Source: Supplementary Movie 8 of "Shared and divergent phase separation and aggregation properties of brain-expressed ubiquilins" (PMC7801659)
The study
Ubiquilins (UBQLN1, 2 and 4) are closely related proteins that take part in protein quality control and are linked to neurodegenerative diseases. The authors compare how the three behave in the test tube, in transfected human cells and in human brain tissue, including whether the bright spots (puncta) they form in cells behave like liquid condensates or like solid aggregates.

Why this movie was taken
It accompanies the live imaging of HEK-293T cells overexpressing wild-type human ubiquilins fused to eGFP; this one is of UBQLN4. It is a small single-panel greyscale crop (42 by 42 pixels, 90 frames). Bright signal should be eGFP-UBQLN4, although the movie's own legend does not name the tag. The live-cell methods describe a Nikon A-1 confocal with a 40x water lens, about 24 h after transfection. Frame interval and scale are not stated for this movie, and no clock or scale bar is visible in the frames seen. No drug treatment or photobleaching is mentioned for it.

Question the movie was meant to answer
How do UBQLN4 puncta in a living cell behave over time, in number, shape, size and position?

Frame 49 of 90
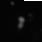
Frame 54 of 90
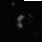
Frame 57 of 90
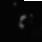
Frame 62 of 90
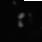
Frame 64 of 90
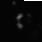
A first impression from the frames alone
A UBQLN4 assembly thins at a neck, divides, and both pieces become compact. Seen: the bridge falls from most of the lobes' brightness at frame 49 to about half near frame 56, a third at frames 62-64 and background by frame 68. The two pieces keep nearly all of the joined signal, about three to two. The upper lobe then changes from a slanted bar (frame 64) through a sideways oval (67) to nearly round (69-70), and the lower one loses its taper. Established: surface tension normally drives droplets to merge, so splitting a condensate needs an outside force or a change in its interface. Inference: slow neck thinning and prompt compaction together fit a soft or viscous body pulled apart better than a rigid one snapping. Fission is the paper's own label for this movie, so the novelty lies in the neck dynamics and what broke it. Adhering puncta separating remains possible.

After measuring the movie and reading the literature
Ubiquilin-4 blob necks, splits, and pieces round up
In one movie a bright ubiquilin-4 blob becomes two lobes joined by a dimming bridge, the bridge is lost, and both pieces become rounder for a while, as soft material might; the paper already labels this movie as fission.

What this movie cannot settle comes first: it has one plane, no clock, no bleaching of one lobe and no marker for whatever moved the blob. Continuity in depth, protein flow through the neck, viscosity and the source of force are all untested. It is one event; 0 of 5 other movies opened show a split.

What is seen is sound. One ubiquilin-4 assembly becomes two bodies. Its waist falls from 0.88 of the dimmer lobe at frame 49 to 0.34 at 56, about a quarter at 62-64, and background by 66. From frame 54 the neck is as narrow as the blur allows, so "thinning" there is really dimming.

Two blurred spots moving apart also show a fading bridge, so I rebuilt that case from the separated pieces. With rigid pieces the true bridge was too bright in 10 of 17 frames. With pieces stretched to each frame's shape this fell to 7 of 17, all at 54-64 (7 of 11); at 48-53 nothing separates one body from two touching ones. A second measure found extra neck signal in 8 of 12 frames, against 0 of 39 matched frames where ubiquilin puncta approach or touch in Movies 4, 6 and 7. A bridge probably existed, but a tether between adhering bodies would look the same, and those movies show that ubiquilin puncta stay side by side for tens of frames.

After the break both pieces lose elongation. The upper goes from 1.6 to 1.0 in four frames, its short axis widening as its long axis shrinks, which favours relaxation over tipping. It does not last: the upper reaches 1.34 at frame 75 and 1.49 at 89, the lower 1.35 at 73. The signal dips 15% and returns to 98%, so most material is kept, but focus drift also moves it, and the three-to-two split drifts from 1.6 to 1.3.

Separation stays near 0.2 pixels per frame through the break. I infer that the ends were carried apart; the cause is unknown. The review I opened reports RNA-granule fission at ER contacts, a lead only.

The source paper already names this event fission in text and legend; Figures 3 and 5 and supplement page 3 add no stills or measurements. What is left as new is a modest set of measurements on one event. The soft-body reading is favoured over adhesion, not proven.

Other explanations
1. Two adhering, never-merged bodies letting go (about 0.25). For: nothing excludes it before frame 54; Movies 4 and 7 show puncta side by side for tens of frames, with the waist in Movie 4 swinging 0.78, 0.34, 0.78, 0.43, 0.81 at frames 31-55 and 0.7-1.0 in Movie 7, so adhesion is common here. Against: those touching pairs give no bridge residual (0 of 39 matched frames), while this one does in 8 of 12. A thin tether between adhering bodies remains possible.
2. Overlapping blur only (about 0.05-0.1). For: 4 of 11 frames at 54-64 lie within the strict limit, though above its median. Against: the rest of the tests above.
3. Tumbling or focus change as the whole story (about 0.1). For: total rises from about 2000 to 4200 early, dips 15% and recovers. Against: short axis widens; separation reaches 13 px. A bridge out of plane just after 65 is not excluded.
4. UBQLN4 on a membrane organelle that divides. For: bracket-like bend at 54-65. Against: no rim seen, but size is near the resolution limit. No marker; untested.
5. Compression artefact. Blocks and dark halos (negative waist after the split) put about 5-10 counts of error on single frames, as large as the residual in any one frame; the argument rests on many frames and on sister movies that look similarly compressed (block patterns seen).

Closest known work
Nearest: PMC7801659 (source; opened). Same event, already named fission. Left as new: only the measurements (bridge against overlap, separation rate, partial reversible rounding, signal budget), n=1.
PMC7779554 (review; opened in passages): stress granules split during disassembly; P-body and stress-granule fission at ER contact sites (citing Lee et al. 2020, which I did not open). Same: condensate fission in living cells. Differs: RNA granules, ER imaged.
PMC4628361 (opened in passages): live eGFP-UBQLN2 inclusions move and merge. Same: live ubiquilin puncta. Differs: UBQLN2; no splitting in the passages read.
PMC13627572 (opened in passages): microtubules reshape SMN condensates. Same: outside structure deforms a condensate. Differs: other protein, stress, no tracked neck break.

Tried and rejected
First fit clipped early frames and the upper lobe; replaced by a check. The rigid overlap test was too lenient because it ignored lobe stretching; the stretched version cut the frames above limit from 10 to 7 of 17 and removed all support before frame 54. Rod tumbling as sole cause: disfavoured by the widening minor axis. Elastic snap: no jump in separation, though the unknown frame interval means a fast recoil could be missed. Thinning law not fitted: width at the blur limit. Rank tests gave small p values but frames are not independent, so not relied on. Two-body fits in Movies 6 and 7 after merging were ignored. Search budget was used up (a check returned nothing).

